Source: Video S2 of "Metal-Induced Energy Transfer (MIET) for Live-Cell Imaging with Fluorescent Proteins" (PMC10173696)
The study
The authors test MIET with fluorescent proteins in living cells. A thin gold film under the cells shortens the fluorescence lifetime of nearby fluorophores; the measured lifetime is converted to height above the surface.

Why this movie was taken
It films live Dictyostelium discoideum (strain carA-GFP, from AX3) in the developed stage: starved in buffer (5 h in Methods, 6 h in Results) and pulsed with 50 nM cAMP every 6 min. Cells sit on gold-coated glass topped with 10 nm silica, in phosphate buffer at room temperature. GFP is on the cAMP receptor cAR1 in the cell membrane. Single panel from a confocal lifetime microscope: colour gives height (yellow low, blue high; bar to about 75 nm), brightness gives fluorescence intensity. Recorded at 20 Hz and binned to 5 Hz for analysis; no clock or scale bar in the frames. A companion video (S2e) maps the height error.

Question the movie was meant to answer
How are cell outline and membrane height distributed across the cell, and do they change over time?

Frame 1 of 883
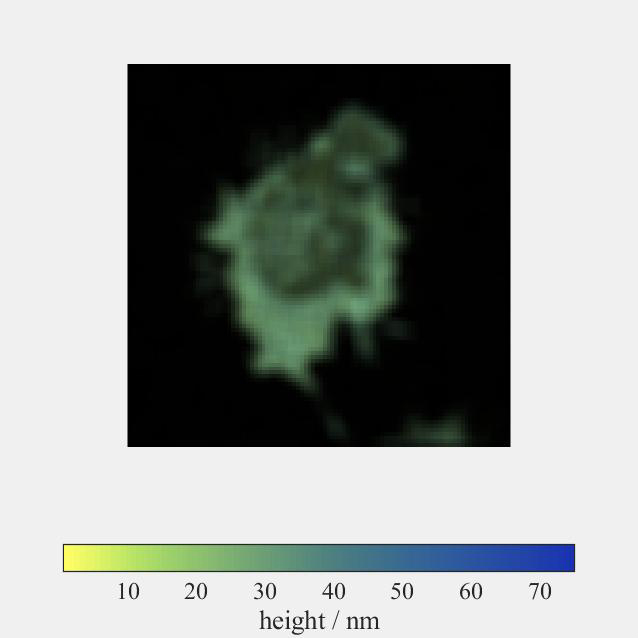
This is the underside of a starved Dictyostelium amoeba, held tens of nanometres above the silica. Starvation and cAMP pulses prepare these cells for aggregation. cAR1, a G-protein-coupled receptor, senses cAMP and signals through G proteins to Ras and the actin cortex. In other work, actin polymerisation pushes out the front, myosin II retracts the rear, and cAR1-GFP labels the surface of crawling cells uniformly (PMC3770602). Here it therefore serves mainly as a membrane marker. Its lifetime reports how close the basal membrane lies to the surface, and the movie tests whether that gap and the cell outline change as the cortex remodels.

The cell is spread and attached, with most of its base at roughly 24–30 nm and no large raised region. The companion error map gives about 7 nm for a single point here, so only differences shared by many points count. Short spikes stud its margin, a lobe protrudes at one end, and a broad flap at the other trails a thin strand, probably a retraction fibre or filopodium. One frame cannot show which end leads. The rim and flap are brighter than the central base, perhaps because upper and lower membranes lie close together there. The dim centre reads similar or slightly lower, so stronger quenching by the gold may also contribute. Part of a neighbouring cell lies nearby.

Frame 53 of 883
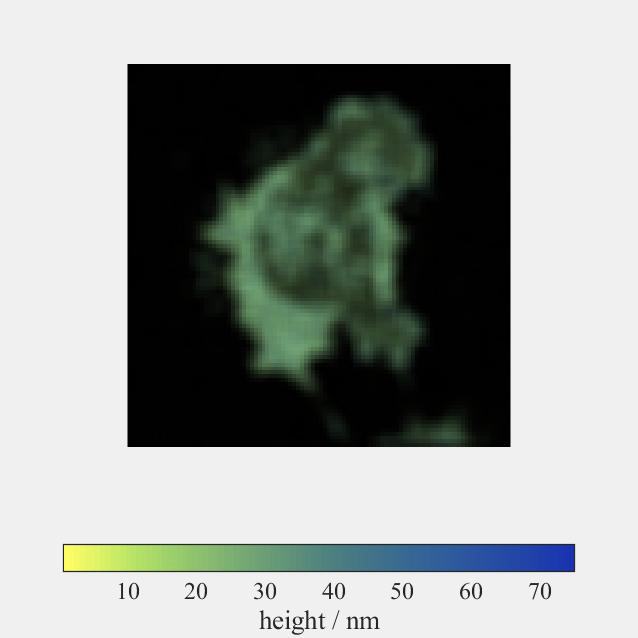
The cell is now extending two pseudopods while the rest of its footprint stays anchored. The lobe at one end widens steadily and sideways. Near the broad flap, the bright rim opens between existing spikes, and a second protrusion fills the space between them, merging them into a ragged pseudopod. Branched actin growth probably drives both, with cortical pressure possibly helping where the rim opened. The spikes may have served as footholds. The second pseudopod first reads slightly high, then settles close to the height of the base, as if its membrane came down onto the silica.

The flap, opposite margin and trailing strand barely move, so adhesion holds there and no rear has yet retracted. Both pseudopods are dim like the central base, which fits thicker, cytoplasm-filled regions showing mainly basal membrane, and supports the idea that the bright rim is thin with two close membranes. The central base becomes patchier, with some spots brighter and a few nanometres higher, perhaps through local cortical remodelling.

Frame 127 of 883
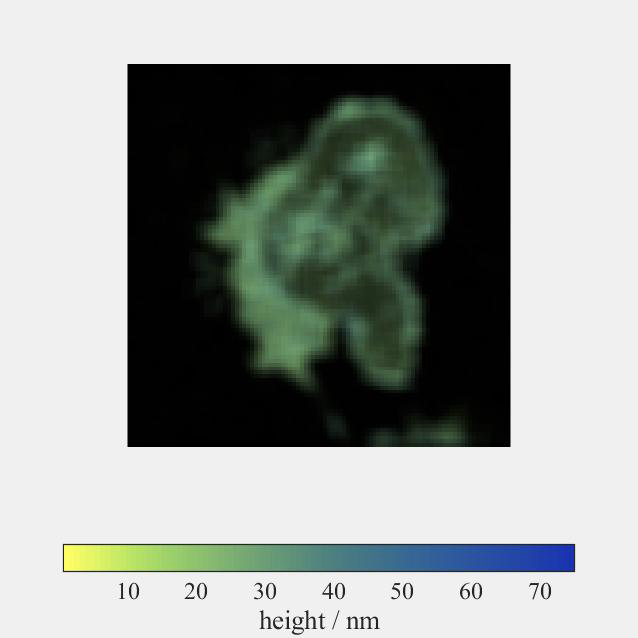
The cell is now polarising: it advances on one side while the spiky rim, flap and trailing strand on the other stay anchored, making that side the likely future rear. The upper pseudopod swells steadily towards the gap between the two protrusions, overtaking a small spike on its edge. The ragged pseudopod beside the flap first lengthens, then broadens into a smooth tongue. Such smoothing fits a continuous actin-driven front replacing separate spikes, with cortical pressure perhaps filling it.

The bright strip of rim between the pseudopods sharpens, then dims and breaks up as the dim base spreads into it, while the margin there barely advances. Cytoplasm has probably moved into this thin fold and separated its two membranes, supporting the earlier reading of the rim.

The edges of the new pseudopods read slightly higher than the anchored flap, perhaps because adhesion there is younger. A brighter, somewhat higher patch also develops inside the upper pseudopod, so contact is uneven beneath it.

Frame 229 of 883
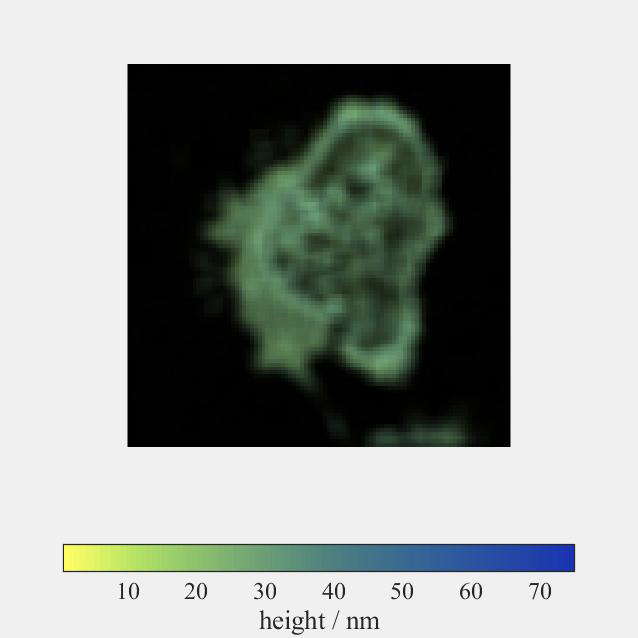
The cell has joined its two pseudopods into one broad front and then nearly stopped advancing. Early on, the margin between them pushes out quickly and fills the notch, with a brief bright strip along the new edge that may be a thin membrane fold. The lower tongue also widens towards the flap and narrows that cleft. After this the outline barely changes: a small point persists at the upper pseudopod's corner, and the tongue's tip blunts and draws back slightly. Actin growth and membrane tension are probably close to balance.

Over the pause, the rim of the upper pseudopod comes down by about 2 nm, consistent with a thin margin settling and adhering. The tongue's tip brightens clearly but does not come down, so settling is not shared by both.

The smooth, dim base breaks into a shifting mottle, and the earlier raised patch fades before new bright spots appear. Cortical remodelling or vesicles near the base could cause this. The flap dims slowly over the same time without changing its outline, so a slow rise of the focus into the cell may also help to reveal the mottle. The flap stays anchored, so the predicted polarity has not yet produced rear retraction.

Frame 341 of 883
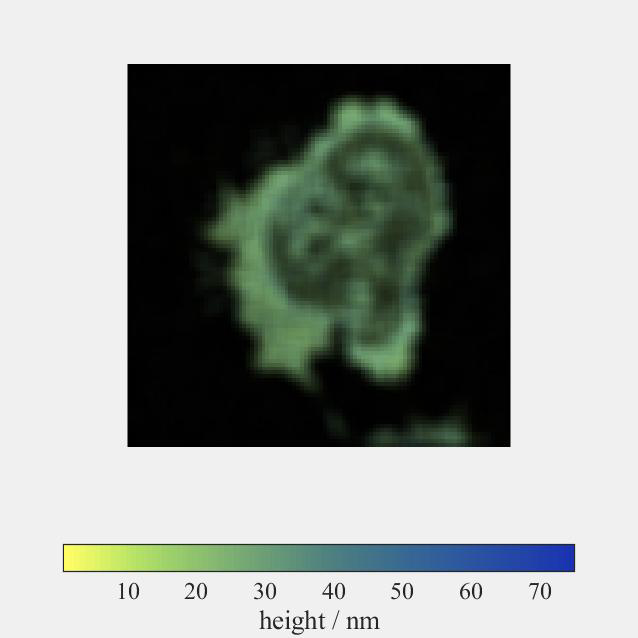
The cell is holding its ground and reorganising its underside rather than migrating: the broad front makes no net advance, and the flap and spiky rim stay anchored. The bright margins at both pseudopod tips widen modestly, and the upper tip becomes notched into small lobes. Because the outer edge hardly moves while the dim base draws slightly inward, cytoplasm is probably withdrawing from the tips and leaving thin, adherent membrane folds, the reverse of the earlier filling.

Early in the interval, within two frames, the fine mottle softens, the flap brightens by about a third, and height falls by roughly 1.6 nm in this cell and its neighbour alike. A focus reset probably caused this; it says nothing about adhesion. After it, basal contrast builds up again, now as coarser bright patches and curved ridges with a clearer dim belt around them. Some patches read a few nanometres higher than the belt, so reduced quenching may add to their brightness. Cortical remodelling beneath an adherent periphery could produce this pattern, but vesicles or membrane folds remain possible. Rear retraction is still absent, leaving the predicted polarity unconfirmed.

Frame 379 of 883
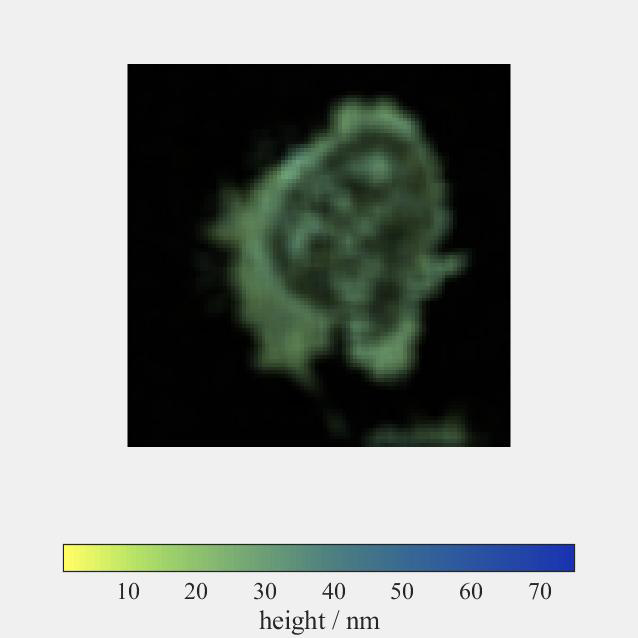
The cell has ended its pause with a new local protrusion from the shallow concavity between its two pseudopods, while the rest of its footprint stays anchored. The margin there first swells into a small knob, then a narrow projection shoots out from it, lengthening mainly late in the interval. Actin assembly probably drives this; the slim shape suggests a filopodium or a narrow new pseudopod, but actin is not labelled.

The knob reads about 2 nm above the typical base, and the tip of the longer projection about 4 nm above it, with no settling yet. This resembles the first stage of the ragged pseudopod, whose membrane also extended slightly raised, though dim pixels give uncertain lifetimes.

On the opposite side, the notch beside the upper pseudopod fills with bright membrane raised by about 3 nm, so protrusion is not confined to one front. A basal patch brightens then fades, showing continued remodelling underneath. The flap does not retract.

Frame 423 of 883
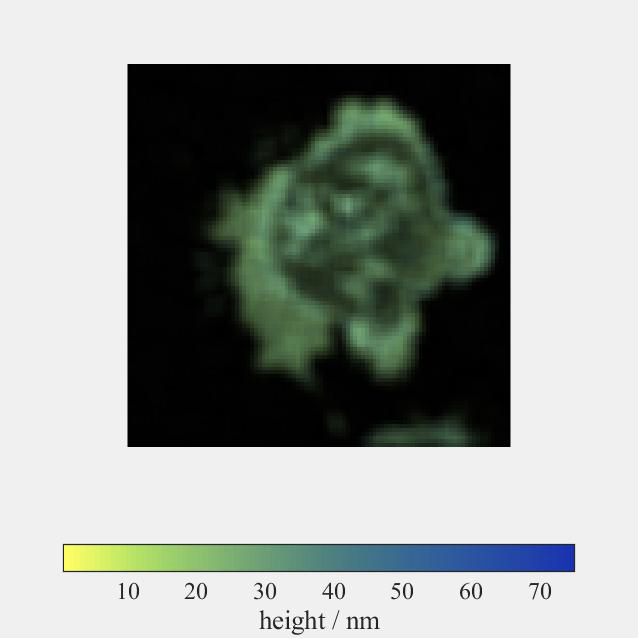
The cell has turned its narrow projection into a broad pseudopod, which favours a pseudopod precursor over a separate filopodium. At first the projection lengthens little and thickens towards its root, and its tip comes down to within 1–2 nm of the base; then its end widens within about 2 s into a rounded lobe. The dim base spreads into its neck, so cytoplasm has probably followed. Branched actin growth is the likely driver, with cortical pressure perhaps helping to round the tip. The swelling end lifts again and its interior then settles, while its outer edge still reads about 4 nm above the base. This again fits membrane advancing before it comes close to the silica.

On the opposite side, the raised membrane that had filled the notch withdraws, and the dim base now reaches almost to an indented margin. Weak adhesion may have made this stretch easy to pull in, but it is only local retraction: the flap and most of the spiky rim hold. Bright basal patches sharpen between the two sides, perhaps through cortical reorganisation.

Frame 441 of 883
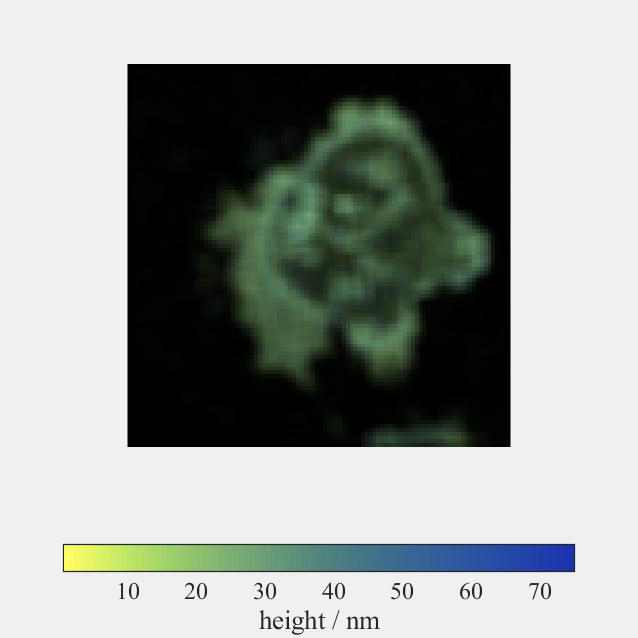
The cell is consolidating its newest pseudopod rather than lengthening it. The tip holds roughly the same reach while the neck broadens, turning a rounded lobe on a stalk into a wide-based wedge. The dim base spreads smoothly into it, leaving a thin bright margin at the end. Cytoplasm has probably filled the former fold and separated its two membranes, as in the earlier pseudopods. Actin growth or cortical pressure could have widened the root. The filled interior reads close to base height, with patches of the rim slightly higher.

On the opposite side, bright membrane again lines the indented margin, so that local retraction did not continue. Just inside it, the bright patch gradually reorganises into a ring around a dim spot. The spot reads much higher only in the last frame; over the preceding seconds it lies at or below the height of the ring, so a raised vacuole is not supported and a cortical pattern is more likely.

The far end of the trailing strand fades by roughly a third while the flap keeps its brightness, perhaps as the fibre starts to detach or drain. The flap and strongly anchored margin still hold, so widening again proceeds without rear retraction.

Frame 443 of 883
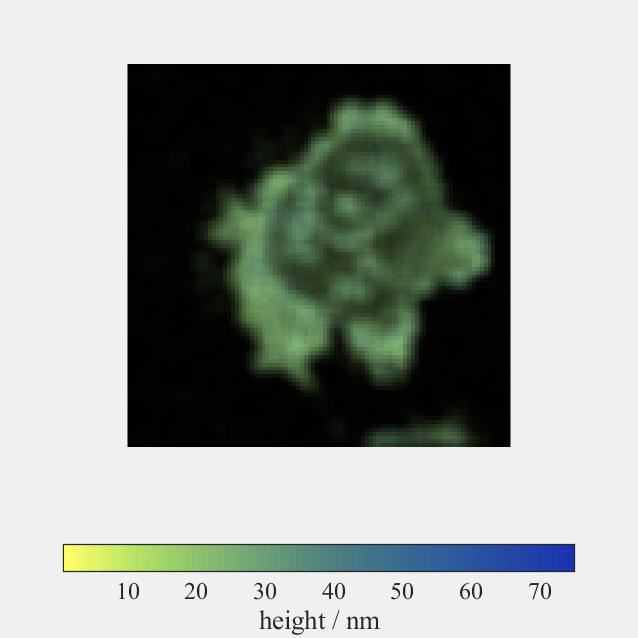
The cell keeps its footprint while its whole base brightens almost at once: the newest pseudopod, the older tongue, the spiky rim and the long-anchored flap all hold their outlines. If each frame is one 5 Hz bin, this took under half a second, so a cell-wide gain of cAR1-GFP or a coordinated change in adhesion is unlikely. The thin flap brightens by about half but the inner base only slightly, which display scaling alone cannot do; a focus reset onto the base is more probable. Height readings fall by about 1.5 nm across the cell and also in the neighbour, as in the early step at frame 247, so this is a measurement shift and not tighter adhesion.

Just inside the indented margin, the ring persists but its dim centre loses contrast, and its single high reading is gone. That brief reading was probably noise in dim pixels, so neither a moving vesicle nor a relaxing lift-off needs to be invoked.

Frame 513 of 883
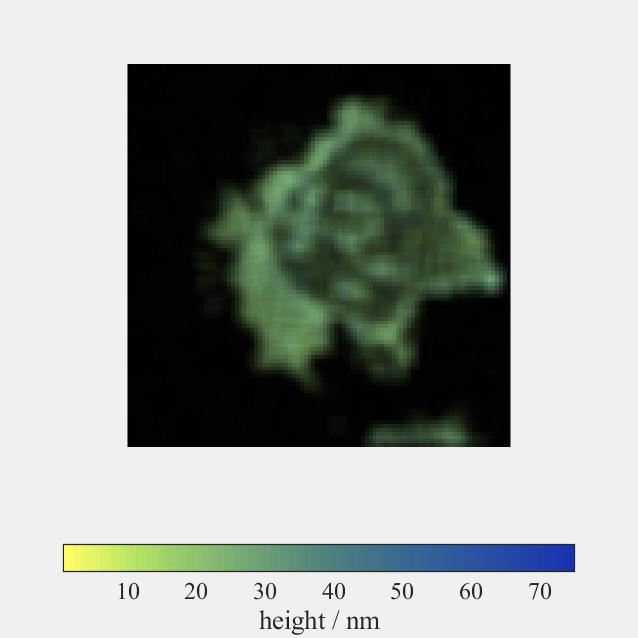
The cell now favours its newest pseudopod while its two older ones shrink at their ends. The newest one first fills and broadens, its dim interior spreading almost to the edge as cytoplasm probably enters. It then stops being a rounded lobe: late in the interval one corner draws out into a point, whose tip reads several nanometres higher than the pseudopod behind it. As in earlier protrusions, new membrane starts out raised, which suggests actin growth focused at one spot, although the tip covers few pixels.

Meanwhile the upper pseudopod loses part of its bright fold and narrows to a knob, and the tongue narrows on the side facing the flap, its end dimming by about a third relative to the flap inside a bright outline. In other work Dictyostelium pseudopods compete, through shared membrane tension or limited actin regulators; that may be happening here, but independent ageing of the older ones would look similar.

The trailing strand fades to a faint remnant, though its stump on the flap remains. The basal patches rearrange into short bars and arcs, so the ring was transient. The flap still holds, so the cell redistributes its front without rear retraction.

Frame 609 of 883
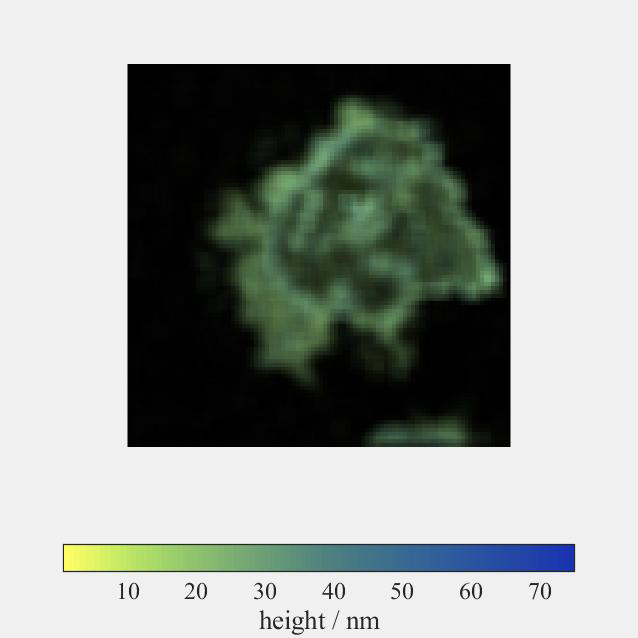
The cell is joining its newest pseudopod to the upper one, much as it earlier fused its first two. The new pseudopod's raised point soon blunts and comes down near rim height with little further reach, again settling after extension. Later a small bump appears in the concavity between the two pseudopods. The margin there pushes outward, and a slightly raised knob forms on the upper pseudopod's shoulder. Actin growth has probably shifted from the tip to this flank, with the dim interior spreading behind it as cytoplasm follows.

At the root of the old tongue, a round dim pocket enlarges inside a bright ridge while the tongue's faint end thins. A vacuole near the base or local cortical reorganisation could produce this; it lasts too long to be flicker, but its dim pixels give uncertain heights. The central patches gather into one brighter spot, reading several nanometres higher, perhaps membrane lifting locally.

The flap dims somewhat but keeps its outline, so rear retraction is still absent.

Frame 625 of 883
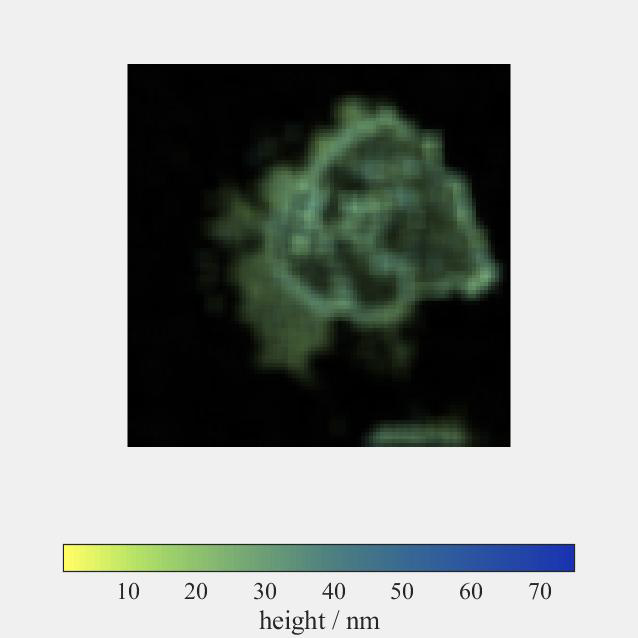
The cell holds its footprint while the membrane signal shifts from its thin, adherent margin to the body inside it. A bright ridge along the inside of the flap and spiky rim becomes smoother and nearly continuous, reading about 4 nm higher than the flap. The ridge may be the edge of the body, where membrane curves up from the surface. The flap and neighbouring spikes have dimmed gradually since frame 443, then lose about a quarter of their signal in the last two frames without any change of outline. A loss this fast fits the focus rising into the cell body better than cortical tension, so it is not evidence of rear retraction.

The pocket at the tongue's root lengthens inward into a trough, while its outer ridge rounds off and the stub beyond it fades, in part with the focus. This shape favours cortical reorganisation over a round vacuole, though dim pixels keep its height uncertain.

At the front, the newest pseudopod's flank straightens, but a small notch beside the shoulder knob shows that its joining with the upper pseudopod is incomplete. The smooth contour beside the upper pseudopod's old tip may also be the body's edge coming into view. The bright central spot breaks into bars, so any lift there was brief.

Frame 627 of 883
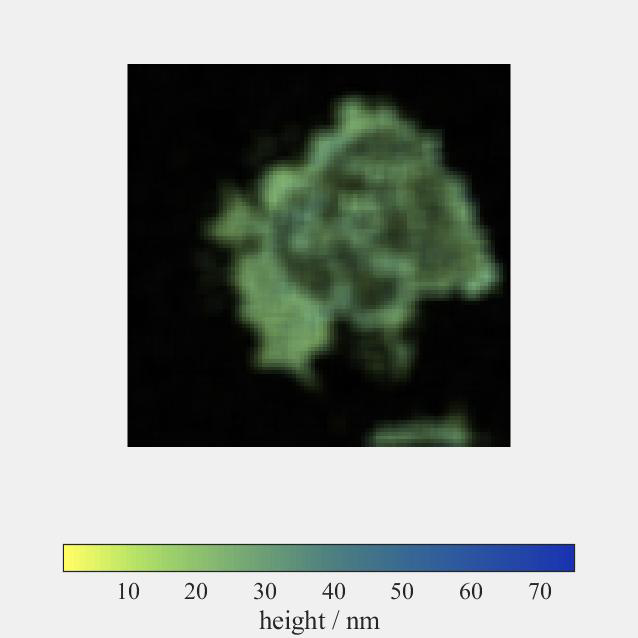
The cell has not moved: within two frames its outline, spikes, flap and pseudopods hold while the signal shifts from the inner ridge to the thin margin. The flap and spikes brighten strongly, the old tongue's faint stub shows up a little more, and the smooth ridge breaks up and loses its prominence. Adhesion or cortical tension is unlikely to change cell-wide this fast. More probably, the focus that had drifted upward into the cell body's curving side membrane was reset to the base, much like the step at frame 443. Height readings again fall by nearly 2 nm across the cell, and somewhat in the neighbour, so this drop should not be read as tighter adhesion.

The body's edge itself looks real, because a dimmer arc inside the flap still reads about 3 nm higher than the flap, as expected where membrane leaves the surface, although higher membrane could also bias that reading. The dim trough survives, softer-edged, so it probably reflects basal organisation, and the flap remains close and anchored.

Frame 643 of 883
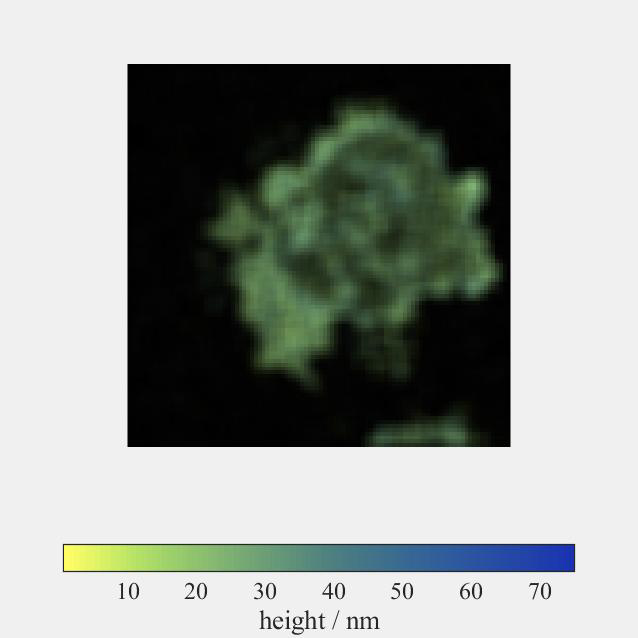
The cell is starting another small protrusion from the flank of its newest pseudopod while the upper pseudopod pulls in its tip. Just beyond the notch beside the upper pseudopod's shoulder, the flank first thickens into a bright margin, then bulges out quickly into a rounded knob. A local burst of actin assembly probably drives it. The knob's edge reads about 2–3 nm above the typical base and fluctuates, without a clear settling. Because it grows outward instead of filling the notch, the notch deepens, so the joining of these two pseudopods has stalled.

As the knob grows, the upper pseudopod's old tip blunts and loses half its signal in under a second. The flap dims only by about a tenth, so this is probably a real local withdrawal and not focus drift. The tongue's stub also loses its last bright spot. Both fit continued turnover of old fronts. Underneath, the trough at the tongue's root partly fills and its ridge breaks up, favouring a transient cortical pattern over a persistent vacuole. The flap keeps its outline, so the rear still holds.

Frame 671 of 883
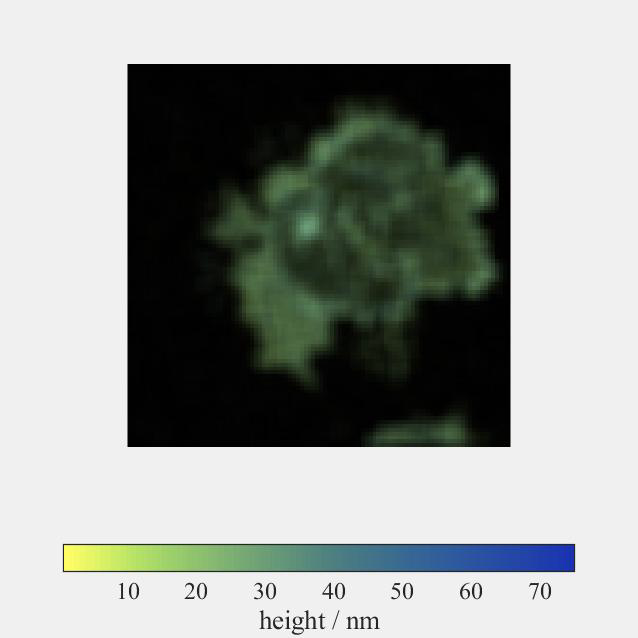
The cell is enlarging its newest side protrusion while membrane beneath the body gathers into a single spot. On the flank of the newest pseudopod, the knob widens quickly into a rounded lobe, then slows to a near stop, as if actin-driven outgrowth came into balance with membrane tension. The dim base reaches its neck, so cytoplasm has probably followed. Its height reading fluctuates and ends slightly above its starting value, so this lobe does not clearly repeat the settling I described earlier.

Just inside the spiky margin, an elongated bright patch shortens over the interval into a compact spot, several nanometres higher than its surroundings. Reduced quenching may brighten it, but extra membrane in a fold or vesicle could contribute. Around it, dim patches inside the flap join into a broad crescent, probably through cortical remodelling, though dim pixels leave their height uncertain.

The late dimming across much of the cell may be focus or display scaling. The flap keeps its outline, so the rear still holds.

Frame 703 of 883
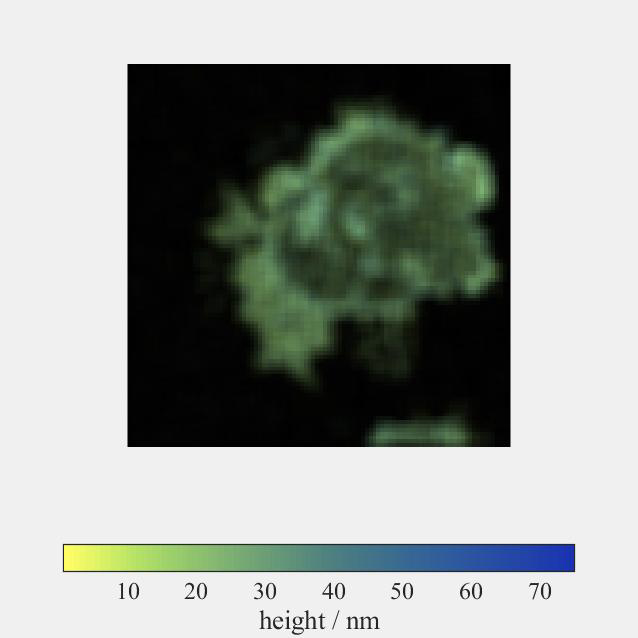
The cell is turning its side lobe towards the upper pseudopod instead of pushing it farther out. The lobe's upper side grows slowly into the notch between them and narrows it, while the lobe's outermost reach barely changes. Its dim interior now joins the base more broadly, so cytoplasm has probably followed. The advancing side reads several nanometres higher than the outer rim, which brightens and ends lower. Unlike the last interval, this again fits membrane extending slightly raised and then settling on the silica. Actin growth has probably shifted to that flank, and the stalled joining may be resuming.

Underneath, the compact raised spot stretches into a short bar, and a second bright spot forms early beside it and persists. Cortical remodelling or membrane folds could produce both; the second spot's height fluctuates too much to show a steady lift.

The earlier dimming reverses without a change in the flap's outline, so it was probably focus or display scaling. Rear retraction is still absent.

